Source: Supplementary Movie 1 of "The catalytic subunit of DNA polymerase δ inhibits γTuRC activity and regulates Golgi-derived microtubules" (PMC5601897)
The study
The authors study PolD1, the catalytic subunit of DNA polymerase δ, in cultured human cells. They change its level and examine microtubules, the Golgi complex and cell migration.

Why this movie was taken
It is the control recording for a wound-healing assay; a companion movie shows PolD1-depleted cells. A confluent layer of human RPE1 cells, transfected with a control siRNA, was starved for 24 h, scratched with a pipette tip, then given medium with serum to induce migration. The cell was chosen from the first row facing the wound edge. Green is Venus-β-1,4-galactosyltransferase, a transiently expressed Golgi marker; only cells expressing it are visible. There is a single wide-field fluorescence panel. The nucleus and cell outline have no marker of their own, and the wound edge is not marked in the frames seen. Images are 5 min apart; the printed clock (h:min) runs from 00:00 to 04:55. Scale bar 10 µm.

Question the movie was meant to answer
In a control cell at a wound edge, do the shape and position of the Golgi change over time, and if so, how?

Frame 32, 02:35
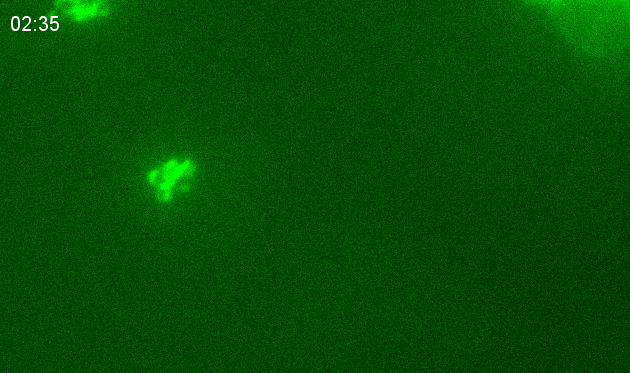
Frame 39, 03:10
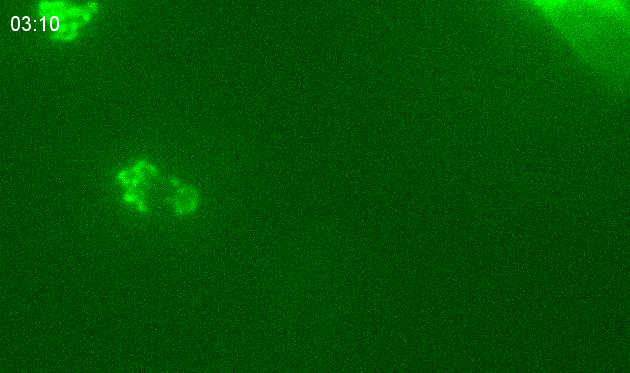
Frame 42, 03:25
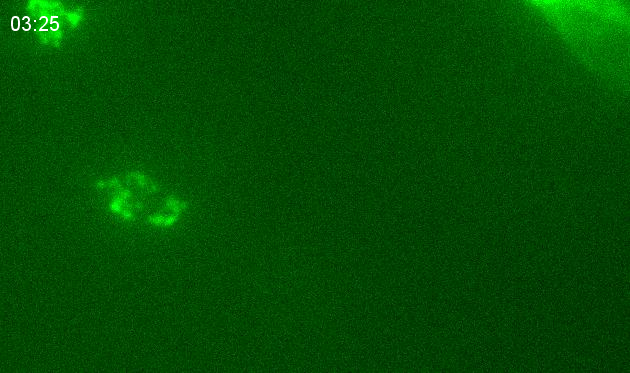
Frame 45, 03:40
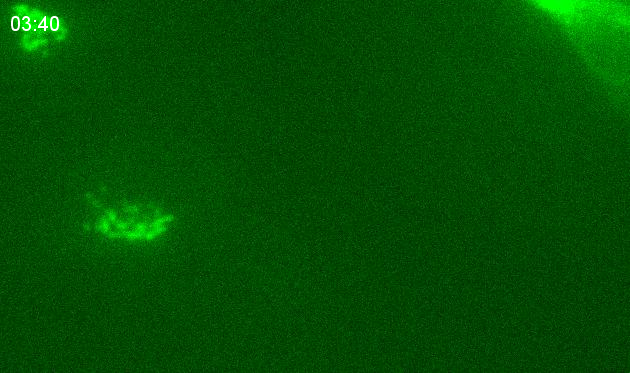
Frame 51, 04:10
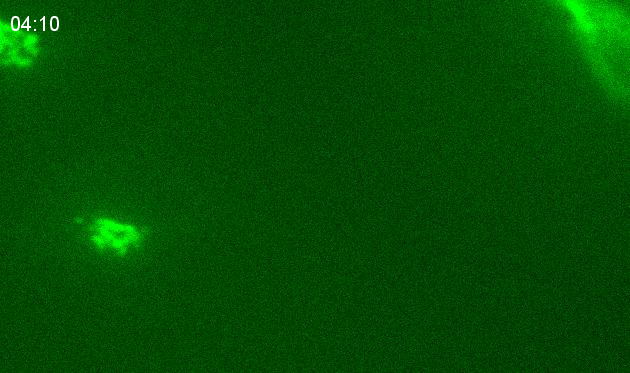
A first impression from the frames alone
A dim rear ring turns into a bright, straight bar, as if a sheet or loop swung from face-on to edge-on. Seen: at 03:05-03:10 the rear is a dim ring or disc a few µm across. By 03:25-03:30 it is a brighter hook, and by 03:35 a sharp straight band that lies along the front lobe. The brightness relation also swaps: the front is brighter at 03:10, while the rear band is among the brightest parts at 03:35. Inference: a sheet or loop pivoting from face-on to edge-on would brighten and straighten in projection without any change in marker. The Golgi may therefore close by hinge-like swinging of a coherent piece rather than by piecemeal gathering of stacks. The straightness could also mean alignment on a microtubule bundle or against the nucleus.

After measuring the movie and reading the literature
Golgi lobe narrows into a bright bar
In one control cell at a wound edge, the dim ring-shaped rear lobe of the Golgi becomes a narrow bright bar within 25 minutes as the Golgi comes back together, but flat images cannot tell whether the lobe tipped onto its edge or squeezed together.

The test that would settle this finding, depth imaging with a nuclear label, cannot be run: the movie is one wide-field channel. What follows is 1 event in 1 control cell, with 0 repeats in the 1 other Golgi movie.

When a cell at a wound turns to migrate, its Golgi moves to the side facing the gap. The source paper says control Golgi fragments slightly, moves and reassembles; its 200-minute still shows two lobes. The finding concerns the next quarter-hour.

The shape change is real. At 03:05-03:10 the rear lobe is a dim ring about 4-5 µm across; by 03:25-03:30 a hook; at 03:35 a straight bar, for one frame. Its short axis falls from 5.5 to 3.1 µm, mean brightness rises 66%, and the brightness order of the lobes reverses. Repeated frames, saturation and a general focus shift do not explain it.

Did a sheet swing from face-on to edge-on? Integrated signal, the proposed test, gave a mixed answer. It is flat within about 5% to frame 42, while ring becomes hook, then rises to 21% by frame 44 (10-27% depending on outline). The flat part argues against most of the piece dissolving and reforming. The late rise comes as the lobes close, so overlap or added material is likely.

Other measurements cut both ways. The lobe lengthens, against a simple rigid hinge. Its lower side is brighter at the hook, but not at frames 40-41 or 44, and its upper half does not lose signal, so transfer of marker to the lower margin is not shown either. Squeezing the ring fits the bar at r=0.86, but unrelated Golgi shapes fit as well or better, so I give that no weight. The haze around the Golgi shifts as if the Golgi moved round the cell body, but haze is not a nuclear label.

The PolD1-depleted cell is not a repeat: part of a plate narrows and stretches into strands, without brightening and with signal leaving my region.

My reading, narrowly held: a persisting piece of ribbon narrows as this Golgi flattens and rejoins (0.45); a sheet swing is possible (0.30), addition or overlap less so (0.20). Cause and mechanism are untested. The nearest opened paper, PMC12058119, already reports a dispersed intermediate then restoration in wound-edge cells, and PMC7290758 shows RPE1 ribbons in 3D along the nucleus. What is left as new is one lobe's path from ring to bar.

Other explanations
1. Hinge-like or rolling turn of a sheet from face-on to edge-on: about 0.30. For: short axis 5.5 to 3.1 µm, mean +66%, signal near constant to frame 42; front dims as rear brightens; faint cell-body haze shifts from right/lower right of the Golgi to above it. Against: lengthening, uneven brightening at the hook, late 10-27% rise. The turn-and-squeeze fit came out with no weight: r=0.86, but four unrelated shapes gave 0.87, 0.93, 0.94 and 0.88 (the last, a plain disc, with no real squeeze).
2. Added material or overlap with the front lobe: about 0.20 as main cause. For: the rise is at frames 43-44 as the lobes close, with most of it on the lower side. Against: flat signal during ring-to-hook; area loss accounts for about half of the mean brightening. It is the first reader's stated refuter, and it came out partly positive.
3. Alignment along microtubules or nucleus: untestable here, no label; could cause the straightness under any reading.
4. Focus, flicker or display alone: about 0.05. Two lobes in one frame change oppositely; neighbour sharpness has no step.

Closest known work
Nearest opened: PMC12058119 (opened at passages). Live imaging in wound-edge HT1080 cells shows the Golgi pass through a dispersed intermediate before restoring its structure. Same: disperse, then restore. Left as new: only the shape path of one lobe, ring to hook to bar, in 1 cell.
PMC5601897 (opened, source): same movie, fragmentation and reassembly; no bar or tilt described.
PMC7290758 (opened at passages): 3D live imaging of RPE1 Golgi, top and side views; ribbon extends along the nuclear envelope in S/G2, compact in G1. Same cell type; tied to cell cycle, no ring-to-bar pivot in the passages read.
PMC6373915 (opened at passages): Golgi position relative to nucleus in mouse fibroblasts; no sheet turning in the passages read.
PMC6464164, PMC10629497: seen in search, not opened.

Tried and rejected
Turn-and-squeeze fit: r=0.86 ring to bar, but unrelated Golgi shapes scored 0.87-0.94; dropped. Movie 2 as a repeat: upper plate's short axis 9.7 to 8.3 (px/6) in frames 57-61 at near-constant signal, then length to 20.6 by frame 67, but the region loses about 30% of its signal as strands leave it, and p95 does not rise overall; not counted. Nucleus from haze: haze moves relative to the Golgi but is not proven nuclear. Early one-sided brightening at frames 40-41, which I first read by eye, failed when measured (ratios 0.92, 1.07); only the hook frames show it. Global defocus not supported. Searches on Golgi turning or 3D tilt found no such event, within titles and abstracts of open papers only.

